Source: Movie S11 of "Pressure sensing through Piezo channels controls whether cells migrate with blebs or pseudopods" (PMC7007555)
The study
The authors use a "cell squasher", a plunger pressing on an agarose overlay, to apply defined uniaxial loads to Dictyostelium amoebae moving under the agarose on glass, usually while chemotaxing to cyclic AMP. They score two kinds of projection: blebs (rounded, abrupt, membrane at first free of F-actin, leaving behind an F-actin scar) and pseudopods (more irregular, slower, always with F-actin at the leading edge).

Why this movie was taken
It belongs to a set (Movies S9–S12) testing mutants in candidate stretch-operated or calcium channels. The text names a triple mutant (MscS and the Trp channels MclN and TrpP) and a double mutant (IplA and TrpP); which strain this file shows is not stated, and a control is not excluded. The printed label gives the load, 400 Pa. Green is probably a GFP reporter for F-actin, as in most of the study, but this is not stated for this movie. Single panel; frame interval and scale are not given.

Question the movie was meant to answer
What projections does this cell make under load, where and how often, and how do its shape and green signal behave?

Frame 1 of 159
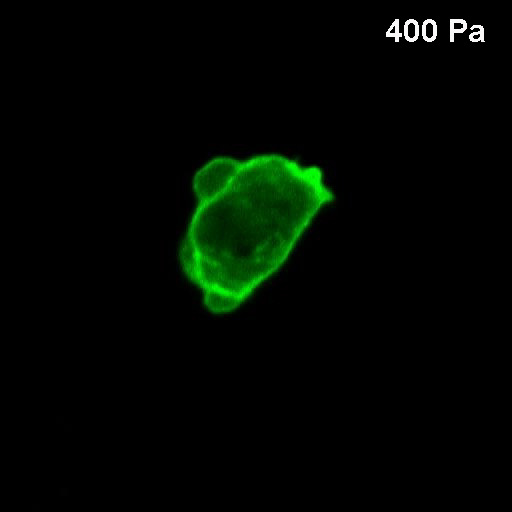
This Dictyostelium amoeba is squeezed between glass and agarose under 400 Pa, and it is blebbing at several places at once. Beneath its membrane lies a thin actin cortex, which myosin II contracts to pressurise the cytoplasm. Where membrane tears free of the cortex, that pressure inflates a bleb. The cell then builds new cortex under the bare membrane, while the old one persists briefly as a scar. A pseudopod is instead pushed out by actin polymerising at its edge. In wild-type cells, load is known to shift the balance toward blebs; the experiment asks whether channels that might sense stretch or admit calcium are needed, though this strain is not identified.

The reporter, probably marking F-actin, outlines a continuous cortex. Three rounded bulges, two along one flank and one at the adjacent end, each lie outside a bright arc that continues the body's contour, as expected of a scar. Their thin, fainter rims suggest that cortex is already re-forming, so these blebs have probably finished expanding. The opposite end carries the densest signal in an irregular, pointed edge. This could be an actin-driven pseudopod or a contracted rear with retraction fibres; a single frame cannot establish polarity.

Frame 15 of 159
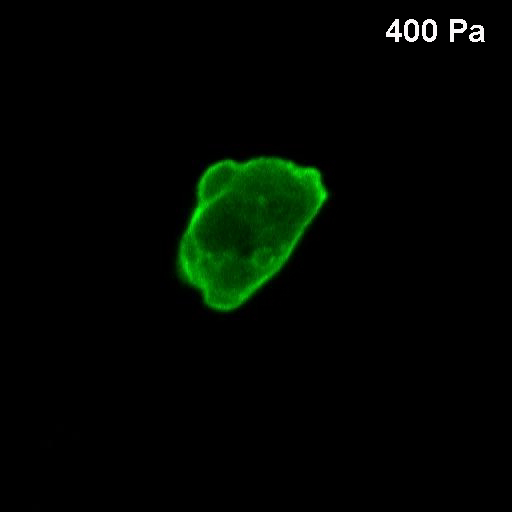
The cell is now turning its blebs into ordinary cell body by taking apart the old cortex and strengthening the new one. The scar under the end bleb goes first, leaving that bleb open to the cytoplasm. The middle flank scar fades next, while the scar under the largest bleb is now only faint across its middle. Over the same interval the bleb rims gain signal, and bleaching could not dim the scars while brightening the rims. This supports the earlier reading that these blebs had finished expanding. Actin released from the scars probably re-enters the pool used for new cortex.

The largest bleb draws in slightly, as expected if myosin is loading its new cortex. The middle bleb instead edges outward on its lower side behind a faint, diffuse rim, perhaps a small secondary bleb.

The actin-dense pointed end thins and pulls back a little, which favours a retracting rear over an advancing pseudopod. The cell has barely moved, so polarity remains tentative.

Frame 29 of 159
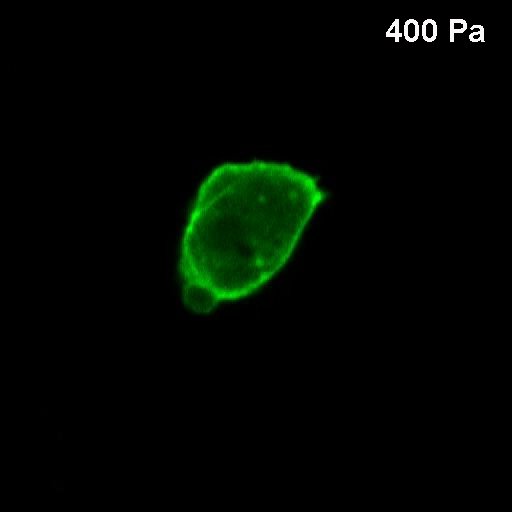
The cell is contracting, and it suddenly releases pressure through a new bleb. For most of this interval its earlier blebs flatten and both ends draw in, while the cortex of the old end bleb thickens, probably as myosin II tightens newly built actin. Then, late and abruptly, a round bleb appears in the concave notch between the end and the flank. Its faint rim, outside a bright, unbroken cortex, fits membrane freshly detached from F-actin. In other Dictyostelium work, concavities favour blebbing because membrane tension there pulls outward, away from the cortex. Contraction probably supplied the pressure here.

The scar under the largest bleb persists as a thin line, so scar removal is slower and less uniform than I suggested earlier. The pointed end shrinks to actin-rich spikes resembling retraction fibres, strengthening the case for a rear. Inside, a ring of reporter collapses to a spot, possibly an actin-coated vesicle or a structure at the glass.

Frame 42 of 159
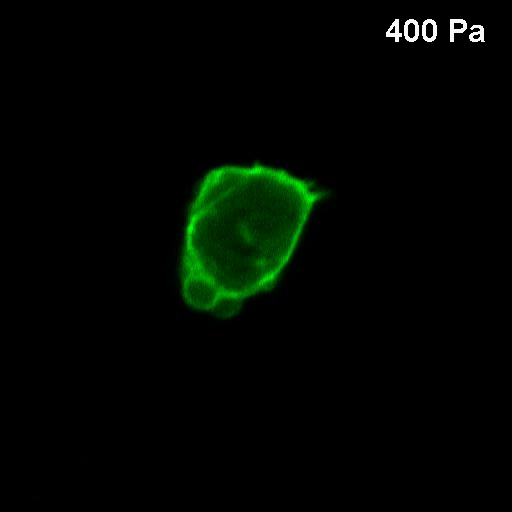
The cell rebuilds cortex around its newest bleb, then blebs again right beside it. Over most of the interval the bleb holds its size while its rim climbs from about two-fifths to three-fifths of the body cortex's brightness, the reporter's sign that actin is reassembling under bare membrane. The new cortex is therefore still thinner than the old, and the old cortex across the bleb's neck has not yet gone.

Then, within a couple of frames, a second rounded bleb with a faint rim appears in the fresh notch between the first bleb and the body, outside an intact arc of cortex. The first bleb probably created that concavity, so one bleb may favour the next. A smaller bulge forms further along the same end, its nature unclear.

The opposite corner withdraws while its spike tip stays out, as a retraction fibre would, strengthening the case for a rear there. Contraction probably still supplies the pressure. An elongated reporter patch also appears mid-cell, perhaps actin at the glass or on a vesicle.

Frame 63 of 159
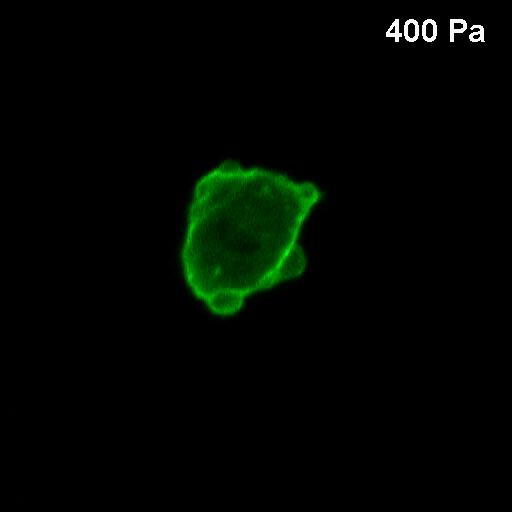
The cell now blebs all round its perimeter, so pressure finds weak spots on every side and no front dominates. First a small pocket, probably a low bleb, opens on the outer shoulder of the largest original bleb, outside that bleb's own bright cortex, so rebuilt cortex can probably be torn from its membrane again. Next a small bleb rounds out at the spiky corner, between its two actin spikes. Later a larger one lifts off the nearly straight flank, and finally a low one rises on the opposite side. These last two have faint rims outside bright, intact cortex, marking recent detachment. Blebbing at the corner weakens my rear assignment, since the cell looks unpolarised and stays in place. The corner site is sharply concave, but the flank bleb starts on little visible concavity and the low one on an ordinary outward curve, so local cortex weakness or poor membrane anchoring probably matters too.

Meanwhile, older blebs mature at different speeds. The paired bleb gains a strong rim within a few frames but keeps its scar; its older neighbour loses its scar and merges into the body. The long scar under the largest original bleb finally fades almost completely. The mid-cell patch shrinks to a spot and vanishes, consistent with a transient actin structure.

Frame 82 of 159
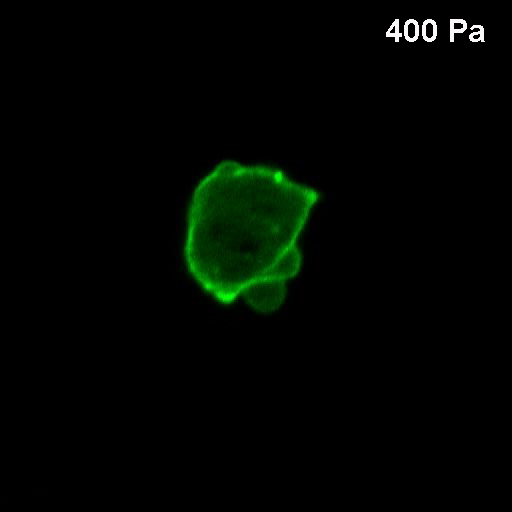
The cell is now pulling some blebs back in rather than absorbing them into its body, and then it releases pressure through a new one. The strongly rimmed bleb at the end shrinks steadily while reporter concentrates at its tip, leaving a compact actin-rich knob; the small corner bleb collapses into a dense point. This fits myosin II tightening rebuilt cortex, as in the retracting blebs of other cell types, and retraction helps explain why so much blebbing yields little displacement.

Late and suddenly, a large round bleb with a very faint rim inflates in the broad, shallow dip between the shrinking knob and the flank bleb. The bright cortex beneath it stays continuous and curves further inward. This stretch of edge was nearly straight beforehand, so it gives only weak support to the idea that notches favour detachment; local cortex weakness could also explain it, and the retractions may have helped raise pressure.

The flank bleb's rim brightens more slowly and its scar persists, while the scar of the low bleb opposite partly opens. Nearby, a dense cortical spot forms and lasts, perhaps locally gathered actin; no clear pseudopod appears.

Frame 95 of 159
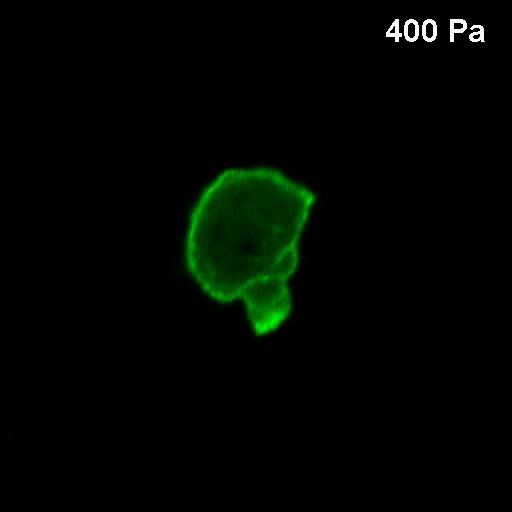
The cell now converts a bleb into what looks like its first clear actin-driven projection, a pseudopod. The newest bleb first gains reporter around its rim, then concentrates it at the tip. The tip becomes angular and advances behind a dense band, as expected if actin polymerisation, probably through Arp2/3 branching, is pushing the membrane. It gains most of its length early and has almost halted by the end, although the band keeps brightening to about twice the body cortex, so actin is then accumulating without further extension. A faint arc across the projection may be the bleb's first cortex left behind, so a small secondary bleb could have supplied part of the early extension. Pressure and polymerisation can thus follow one another at one site.

Elsewhere the cell dismantles older actin structures. The neighbouring knob disperses, the dense cortical spot fades late, and the low bleb opposite flattens into the body. Actin may be recycled to the new tip, since bleaching alone would not brighten it. The old cortex across the projection's base thins but persists, while the flank bleb's scar begins to open at one end. The opposite edge draws in slightly, hinting at emerging polarity.

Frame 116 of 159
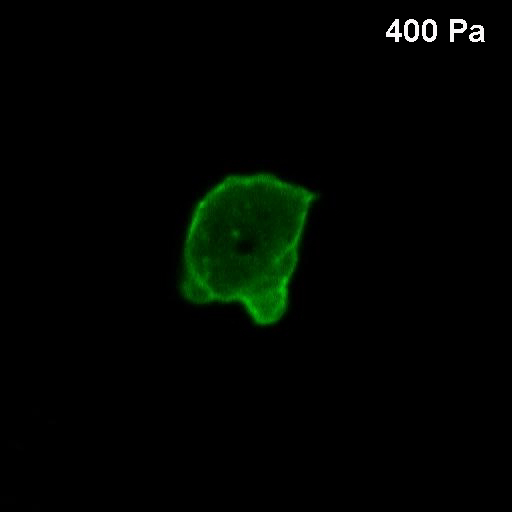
The cell abandons its brief actin-driven projection and releases pressure elsewhere through a new bleb. The projection stops advancing, then its dense tip band disperses and the tip rounds up and draws back, probably because polymerisation at the edge no longer keeps pace with disassembly and contraction. The tip dims far more than the rest of the cortex, so bleaching alone cannot explain it. The inner arc and then the cortex across the base fade late, as scars do, opening the projection to the body; this supports a bleb contribution to its growth.

Midway, a rounded bleb with a faint rim appears abruptly outside an intact arc of cortex at the body's neighbouring convex shoulder. It shows again that a concavity is not required, so local cortex or anchoring weakness probably matters here. Its rim strengthens only slightly and its scar persists.

The opposite edge and adjoining flank draw in, perhaps supplying pressure, but the polarity I suspected does not develop into sustained advance. A small reporter spot emerges mid-cell, its identity unclear.

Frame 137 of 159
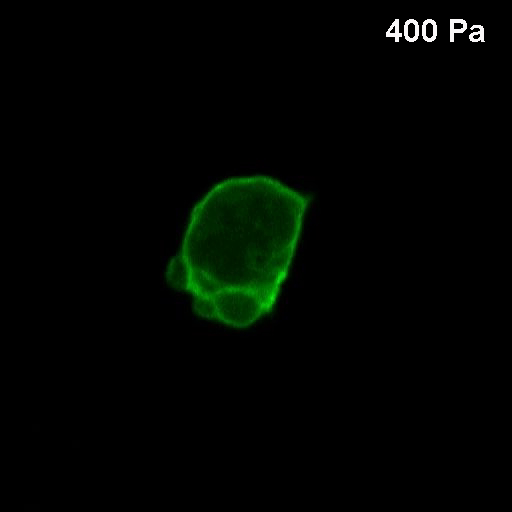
The cell now blebs in a chain along one end, while the failed pseudopod contracts beside it. Early and abruptly, a large round bleb with a faint rim fills the notch between that projection and the shoulder bleb. A small bleb then fills the new notch beside it, and a third lifts off late where the shoulder bleb meets the flank. A bright, intact cortex lies beneath the large and third blebs. The first two sites are sharply concave, which strengthens the case that a bleb can create a notch favouring the next. The third site is nearly straight, because the shoulder bleb has already drawn in there, so being next to a bleb may matter for another reason, such as weakened cortex or anchoring.

The projection shortens as reporter concentrates along its outer edge, so this dense actin marks retraction, probably driven by myosin II, rather than renewed protrusion. The shoulder bleb first swells, then gains a strong rim and draws in with its scar still fading; its contraction may help supply pressure. The large bleb's rim brightens steadily, while the old flank scar nearly disappears.

The mid-cell spot vanishes and a faint ring appears nearer the flank, perhaps actin on a vesicle. Blebs cluster at this end, but the body does not advance.

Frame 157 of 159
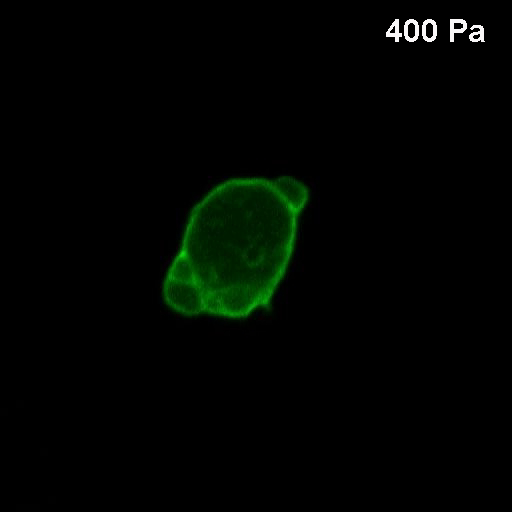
The cell extends its bleb chain, then releases pressure at the opposite end, so it stays unpolarised. Early and abruptly, a bleb with a very faint rim fills the notch between the side bleb and the small end bleb. The rims of its neighbours persist as partitions, further supporting bleb-made concavities as favoured sites. Its own rim then strengthens steadily as cortex rebuilds.

The old projection draws in and loses its dense actin, leaving a small spike like a retraction fibre, while the large end bleb's scar fades and its space joins the body. Opposite, actin gathers at the pointed corner as it narrows; late and suddenly, a bleb rounds out there over an intact cortex, probably from the slight concavity beside the spike. Contraction at both ends may have supplied the pressure.

The mid-cell ring blurs, then sharpens, perhaps a vesicle shifting in focus or regaining actin. Whatever the strain, this cell blebs repeatedly at 400 Pa, yet barely moves.

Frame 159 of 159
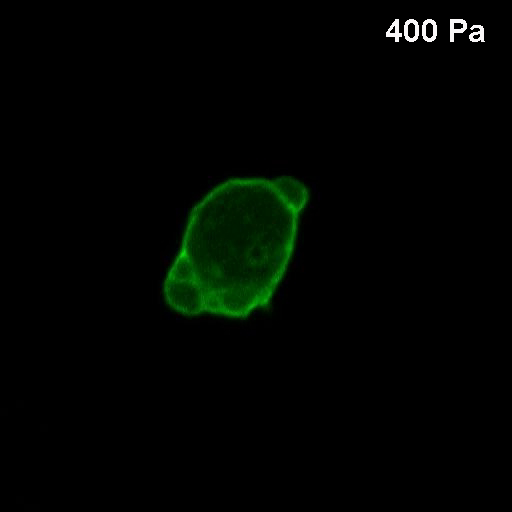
The cell changes little over these last two frames, which tells us that its newest bleb has already stopped growing. The bleb keeps its size and its bright, unbroken scar, so expansion was brief, while cortex rebuilding is far from complete. Its rim is uneven: the outer curve is still less than half as bright as the body cortex, and the side beside the junction with the flank is clearly brighter. That brighter side may be cortex inherited from the actin-rich corner, or a place where actin is reassembling first.

The bleb chain at the other end also holds its shape, its partitions still standing, and no new projection forms. The mid-cell ring persists, its identity still unknown.

Over the whole movie, this cell makes blebs repeatedly around its perimeter, often in notches beside earlier ones, and only one brief, probably actin-driven projection. Its centre shifts by less than a fifth of its diameter, mainly because the edge opposite the bleb chain draws in. Without the strain or an unloaded comparison, the movie cannot show whether the channels matter.

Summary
Under 400 Pa, this Dictyostelium amoeba repeatedly makes blebs while barely moving. Pressure, probably from myosin II contraction together with the load, lifts membrane off the actin cortex. The cell then rebuilds cortex under the bare membrane and dismantles the old one, assuming the reporter marks F-actin.

It begins with three blebs already expanded (frame 1), whose rims strengthen as some scars fade (by frame 15). New blebs form at one end (by frames 29 and 42), then around the perimeter (by frame 63). Some are absorbed into the body, while others shrink into actin-dense knobs (by frame 82). A new bleb at frame 82 becomes an angular projection with a dense actin tip; it has almost halted by frame 95 and withdraws by frame 116. Afterwards the cell blebs at a convex shoulder (by frame 116), in a chain along one end (by frames 137 and 157), and at the opposite corner (by frame 157). No lasting front develops. Elapsed time is not stated: the file holds 100 distinct images, some shown twice. Movies S1 and S2 carry clocks of 2 s per image; if that applied here, which is a guess, the record would last about 3.3 minutes.

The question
Partly answered. The cell makes mostly blebs: three at the start and about thirteen more, against one brief, probably actin-driven projection (frames 82–95). Blebs arise on all sides. About seven of the thirteen start in clear notches (by frames 29, 42, 63, 137 and 157); the others start on nearly straight or convex edges (by frames 63, 82, 116 and 137). Frames 42, 82, 137 and 159 show faint or newly strengthened rims outside bright old cortex. The body becomes more compact, losing about a tenth of its outlined area, and its centre shifts by less than a fifth of its diameter, mostly because one edge draws in. Total signal falls by almost half, possibly from bleaching, while individual rims brighten. Companion Movie S9 shows another cell blebbing all round at 400 Pa, whereas the cells in Movies S10 and S12 remain elongated and polarised, with reporter-rich fronts, under the same load. So 400 Pa does not make every cell behave this way. Without strain identities or an unloaded period of this cell, the movie cannot show whether load caused the blebbing or channels matter.

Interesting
Blebs beget neighbours. By frames 42, 137 and 157, new blebs fill notches beside older ones. Each bleb may create a concavity where membrane tension favours detachment, as found in chemotaxing Dictyostelium [PMC5532237], or adjacent cortex may simply be weak; the nearly straight sites used by frames 63, 82 and 137 favour the second for some blebs. The pattern is clear in this cell, the cause only moderately likely. Test by mapping curvature, cortical actin and membrane–cortex linkers before each bleb, against randomised sites.

A bleb may seed a pseudopod. Between frames 82 and 95, one bleb gains a dense actin tip and advances, mostly early on, while the band goes on brightening as extension halts. Rebuilding cortex may sometimes become a polymerising front. Confidence is moderate, with one case and a possible secondary bleb. Test with an Arp2/3 or SCAR reporter and acute Arp2/3 inhibition.

Scars last unequally. One original scar opens by frame 15, while the largest bleb's scar lasts until about frame 63. In microchannels, Dictyostelium scars disappear within a few seconds [PMC5051935]. Scar size, crosslinking or disassembly factors may differ. The difference is clear, its cause unknown. Test by measuring scar lifetimes with cofilin and coronin reporters, correcting for bleaching.

